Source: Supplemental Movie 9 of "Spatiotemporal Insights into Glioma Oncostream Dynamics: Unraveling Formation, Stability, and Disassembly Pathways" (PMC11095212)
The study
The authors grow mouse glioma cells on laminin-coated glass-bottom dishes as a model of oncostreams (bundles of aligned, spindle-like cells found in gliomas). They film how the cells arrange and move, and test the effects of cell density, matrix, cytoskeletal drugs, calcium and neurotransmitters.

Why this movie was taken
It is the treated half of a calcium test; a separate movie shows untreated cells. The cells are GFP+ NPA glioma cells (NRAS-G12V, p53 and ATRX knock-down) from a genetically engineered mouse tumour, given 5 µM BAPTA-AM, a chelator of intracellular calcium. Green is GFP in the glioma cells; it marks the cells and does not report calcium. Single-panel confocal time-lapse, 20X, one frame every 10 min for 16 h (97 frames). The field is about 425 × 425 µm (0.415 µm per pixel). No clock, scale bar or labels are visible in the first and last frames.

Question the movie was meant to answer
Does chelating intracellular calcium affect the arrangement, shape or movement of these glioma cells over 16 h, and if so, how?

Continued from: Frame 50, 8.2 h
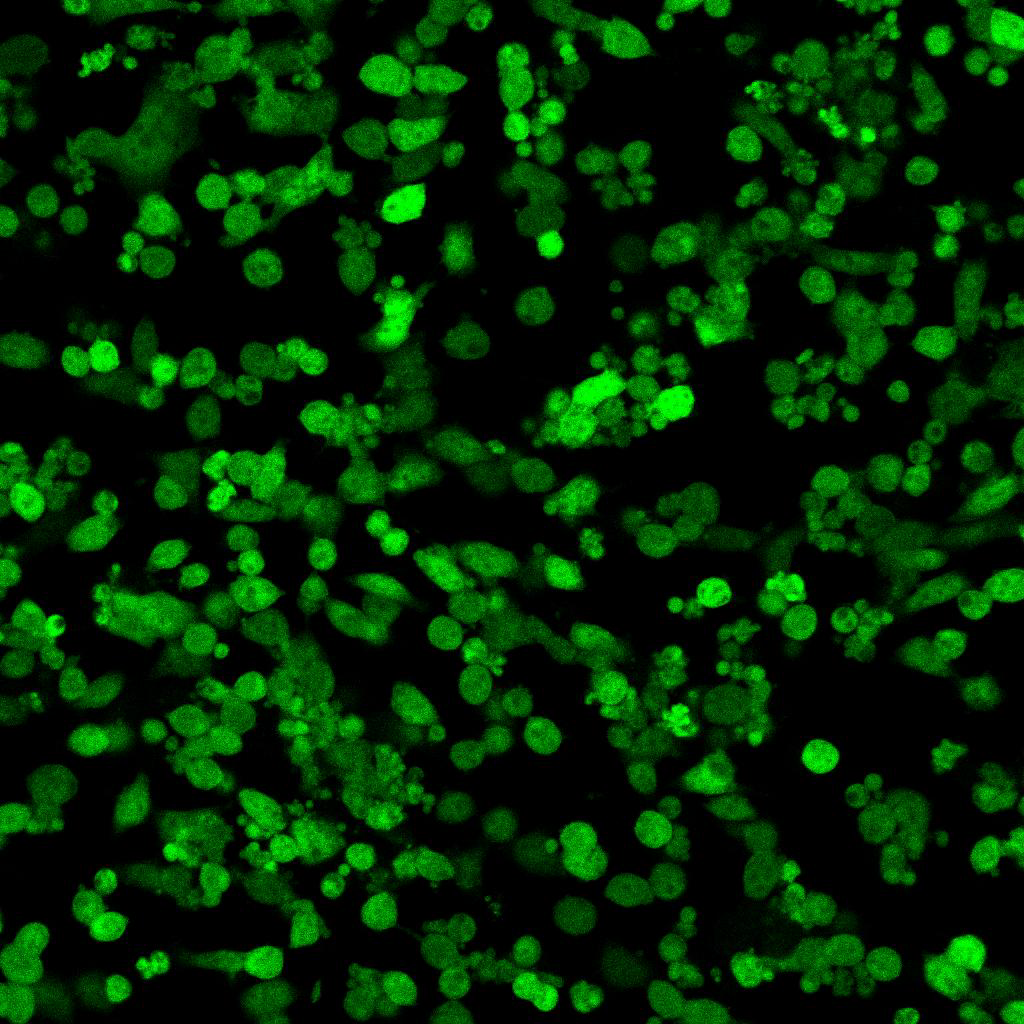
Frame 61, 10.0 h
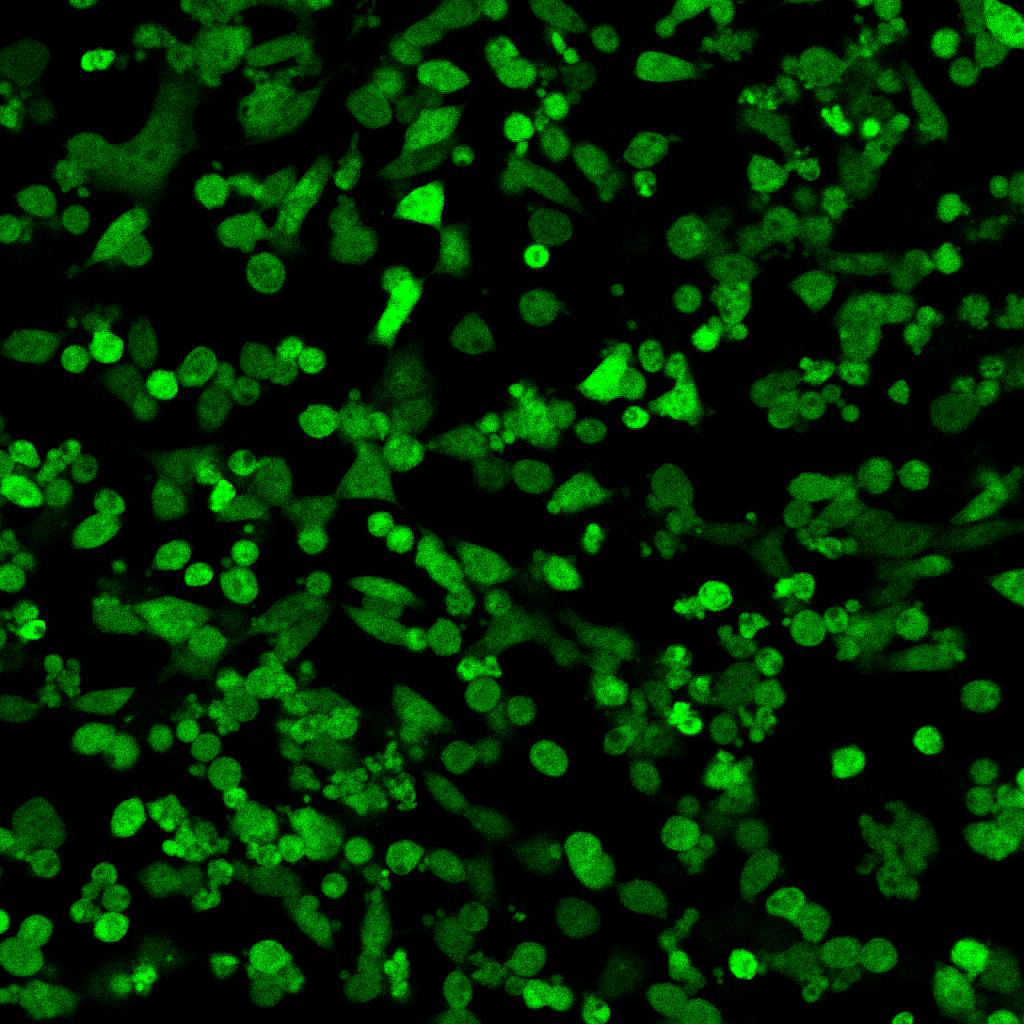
Some glioma cells are re-spreading, so the collapse is at least partly reversible. The bright upper-stream cell that had blebbed smooths from 8.5 h and lengthens into a rod. A central oval becomes a triangle by about 9.0 h and keeps a thin process. In the bright clump, two compact cells grow angular edges from about 9.0-9.3 h. A lobed cell in the upper stream loses its distinct blebs, and slender cells reappear nearby.

Blebbing in these recovering cells was therefore reversible, and was probably driven by cortical contraction after weakened adhesion rather than by committed apoptosis. Renewed Rac-driven actin protrusion and integrin grip could explain the slow spreading, perhaps because BAPTA is leaking out or its buffering is being compensated; cellular adaptation to the lost calcium signals is an alternative.

Recovery is uneven and still the minority. A lobed group at the lower right blebs extensively from about 8.3 h and another, below and to the right of the bend clump, from about 8.8 h; lower-left clusters stay fragmented, so death remains likely for some. The sheet as a whole still loses ground, covering about 41% of the field against 44% at 8.2 h. Recovering cells mostly spread in place; the streams have not yet re-formed.

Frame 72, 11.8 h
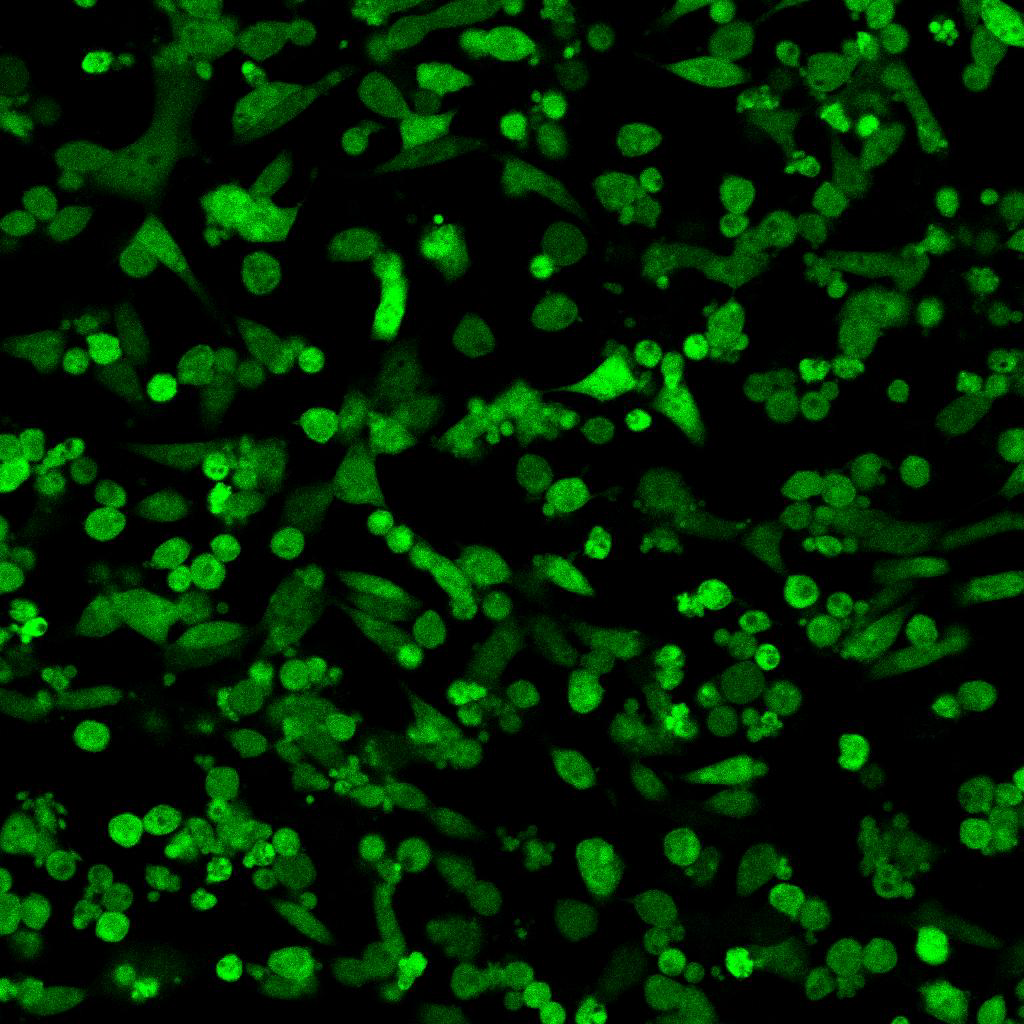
Some glioma cells are regaining true spindle form rather than just flattening, although the sheet as a whole has not yet recovered any ground: coverage slips from about 41% to 39% and few cells are elongated. In the bright clump at the bend, one cell slowly draws out a pointed process, and its partner lengthens into a tapered wedge, mostly between about 10.8 and 11.2 h. An upper-left cell pushes a long, thin process toward the lower right between about 11.5 and 11.8 h, roughly 30 µm in 20 minutes. Extension that fast implies that actin protrusion and laminin grip still work, and probably microtubules too. Right-hand spindles lengthen along the old stream axis, perhaps guided by surviving neighbours, so alignment is returning locally.

Shape remains unstable, however. The bright angular cell in the upper stream rounds by 11.0 h and blebs by 11.2 h, and an upper-left spindle collapses into a blebbed mass by 10.7 h, then partly smooths. Cells thus seem to shift between protrusion and contraction, probably as the Rac–Rho balance changes. Fading BAPTA buffering could explain the trend, but is untested here. The lobed groups at the lower right and beside the clump stay fragmented, so recovery is incomplete.

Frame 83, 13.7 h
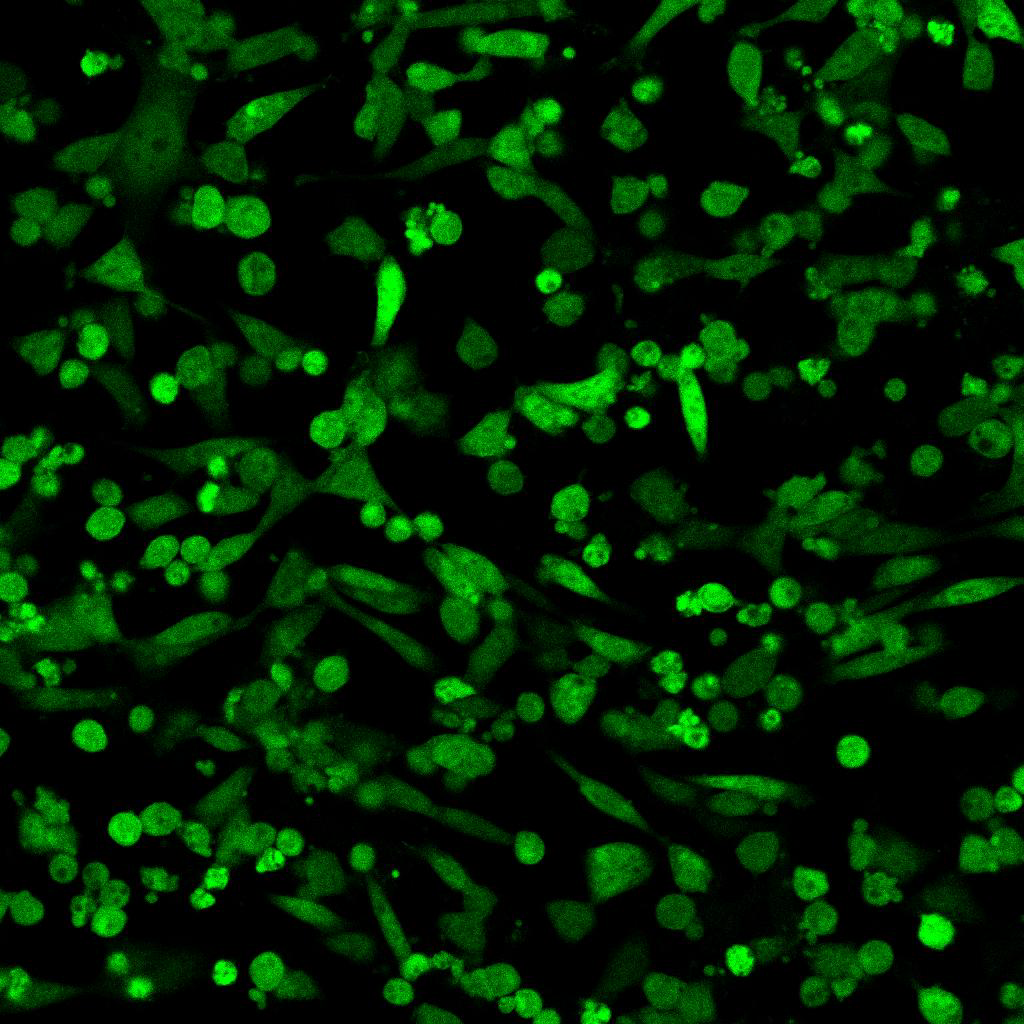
Re-spreading now roughly balances the continuing losses, and individual glioma cells are rebuilding polarity. The sheet's footprint has stopped shrinking, at about 38% of the field, but it has not regrown; what rises clearly is the share of strongly elongated cells. Next to the triangular cell bordering the largest gap, a round cell becomes oval by 12.2 h and a spindle by 13.0 h, then sends a thin process toward the triangular cell by 13.7 h. The bright upper-stream rod and a cell of the bend clump taper into spindles by about 12.7 h. Such stepwise elongation fits renewed actin protrusion on laminin, with microtubules probably stabilising the long axis.

Below, ovals lengthen into slender spindles roughly parallel to their neighbours, and right-hand spindles extend along the old axis. Alignment is returning in patches, probably through crowding and contact, though wide gaps still separate them. The lobed mass left of the clump resolves into smoother cells, further evidence that blebbing was often reversible.

Some cells still fail: a bright upper-stream cell has fragmented by 12.2 h beside a smooth neighbour that stays whole, and an angular upper-left cell rounds between 13.0 and 13.3 h.

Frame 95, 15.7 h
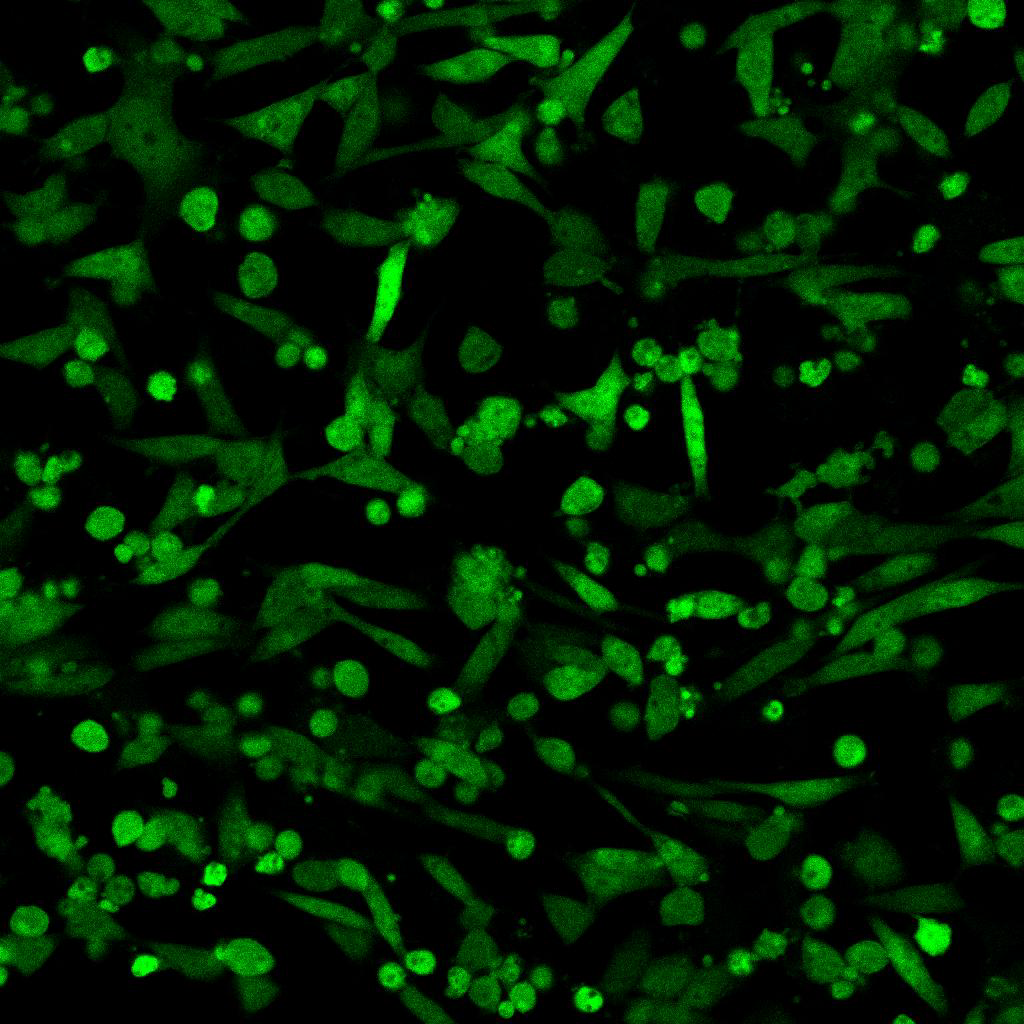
Neighbouring glioma cells are rebuilding short aligned groups as the movie nears its end. In the upper stream, compact cells broaden into triangles and long spindles. On the right, a lobed group resolves into tapered cells, while spindles below it lengthen along the old stream axis. Adhesion and protrusion evidently work again in many cells, with renewed contact probably helping to orient them.

Contractile failure persists alongside this. Left of the bend clump, an angular cell blebs apart by 14.0 h. A broad cell farther below is still spread at 14.5 h, blebs along its upper edge at 14.7 h, and stays lobed for the next hour. The clump itself splits: one partner becomes star-shaped, while the other appears to pull away to the left and round up by about 15.0 h, so cells can now separate by moving.

Gains and losses still balance across the sheet: coverage stays near 37-38% of the field, less than half of the starting sheet, even as local alignment climbs further from its low at 8.2 h. Individual cells recover form and polarity without restoring the continuous streams. Fading BAPTA buffering remains a guess.

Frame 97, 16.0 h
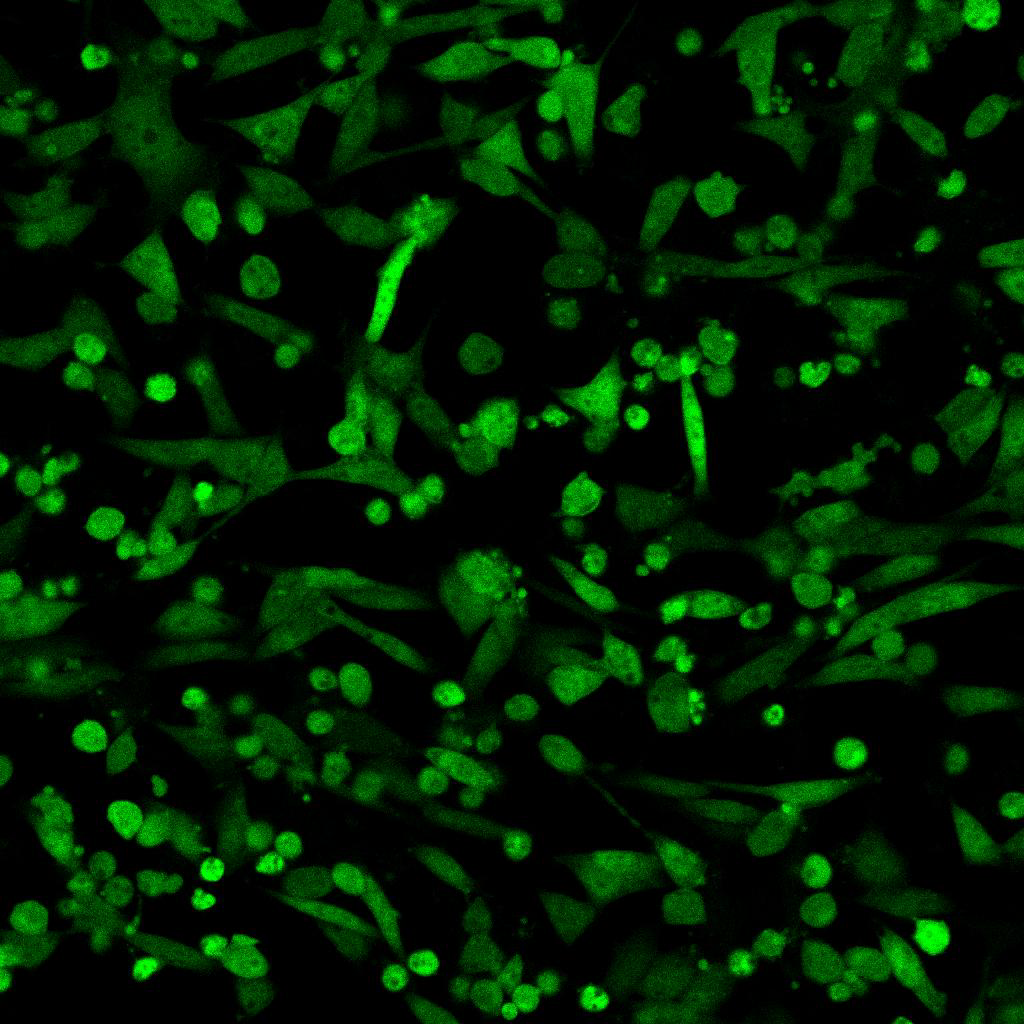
Some glioma cells now move and repolarise, not merely spread in place. In the upper stream, a long spindle shifts its body roughly 10 µm away from its pointed end within 20 minutes, leaving a thin trailing strand and pushing out a tip ahead, as expected when adhesion and rear contraction are coordinated again. An upper-left cell withdraws its sideways process by 15.8 h, then becomes a triangle with a new axis, so polarity is rebuilt but not yet stable. A rod on the right tapers into a spindle. Over the last hour, typical local movement is about 4 µm/h, up from 2.5-3 µm/h during the collapse.

Many cells remain round or fragmented. Where a round body at the edge of the largest gap seems to become two at 16.0 h, a faint neighbour is already beside it at 15.8 h, so a loosely attached cell has probably come back into focus rather than the body dividing.

Over 16 h, these treated cells lost shape, adhesion and alignment, then partly recovered protrusion, movement and local order. An untreated sheet filmed for the same time stays confluent, aligned and moving, so the collapse belongs to the treatment rather than to imaging or age of the culture. Whether lost calcium signals cause it stays open without a calcium readout.

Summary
Glioma cells hold spindle form by balancing actin protrusion and laminin grip against actomyosin contraction; crowding then aligns them into streams. At 0.0 h the treated cells cover about 84% of the field as a locally aligned sheet. Many shorten within 10 minutes, and by 2.8 h most are ovals or round cells covering 59%, often still in doublets and chains, so matrix grip probably weakens before cell–cell contact. Gaps open mainly because cells retract in place. Blebbing and fragmentation spread cell by cell, though one blebbed cell has smoothed by 4.3 h. Local alignment is weakest around 8.2 h.

From about 8.5 h more blebbed cells smooth and re-spread, so blebbing did not always mean apoptosis. Tapered spindles reappear by 11.8 h and become common by 13.7 h. Coverage never regrows: it levels off at 37-38% from about 13 h, as re-spreading offsets further losses. At 16.0 h spindles and triangles form short aligned groups and some cells move, while many others remain round or fragmented, some probably dead. Fading BAPTA buffering could explain the recovery, but so could cellular adaptation.

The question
Largely answered for the treatment, not for calcium itself. After BAPTA-AM, the cells lose spindle shape and continuous streams (0.0 to 2.8 h), round up and bleb, and barely move: typical local movement is about 2.5-3 µm/h during collapse, rising to about 4 µm/h in the last hour. In the untreated movie the sheet stays about 89% covered for 16 h, becomes better aligned and moves at about 5-8 µm/h. A glutamate-treated sheet also stays confluent, so adding a compound and filming do not by themselves cause collapse. Shape and local alignment partly return at 11.8 to 16.0 h, but the sheet does not re-form. Each condition is one field, no BAPTA-AM vehicle control was seen, and GFP does not report calcium. BAPTA also acts independently of calcium: in blood cancer cells it inhibits the glycolytic enzyme PFKFB3 and can kill (PMC10491774).

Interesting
1. Some blebbed cells re-spread, the earliest smoothing by 4.3 h. Blebbing may reflect contraction after lost adhesion rather than committed death. I am confident of the reversal, less so of the cause. Test: caspase and membrane-integrity dyes with a calcium indicator, plus BAPTA washout, re-dosing, ROCK inhibition, and a weak-chelating analogue such as tetrafluoro-BAPTA-AM.

2. A very broad, flat upper-left cell stays attached and broad throughout, shrinking then re-spreading, while most neighbours round. It might be polyploid, have stronger adhesions, or dilute BAPTA in a larger volume. I am fairly sure of its persistence; the explanations are guesses. Test: DNA stain, paxillin imaging and single-cell calcium measurements.

3. On the right, re-spread spindles at 16.0 h lie within about 5-10° of the stream axis seen at 2.8 h, after alignment there had weakened to its low at 8.2 h. Surviving neighbours may guide them, or deposited matrix may act as a memory. Confidence is good for orientation, low for mechanism. Test: track orientation, image laminin and fibronectin, and reseed cells on the decellularised matrix.

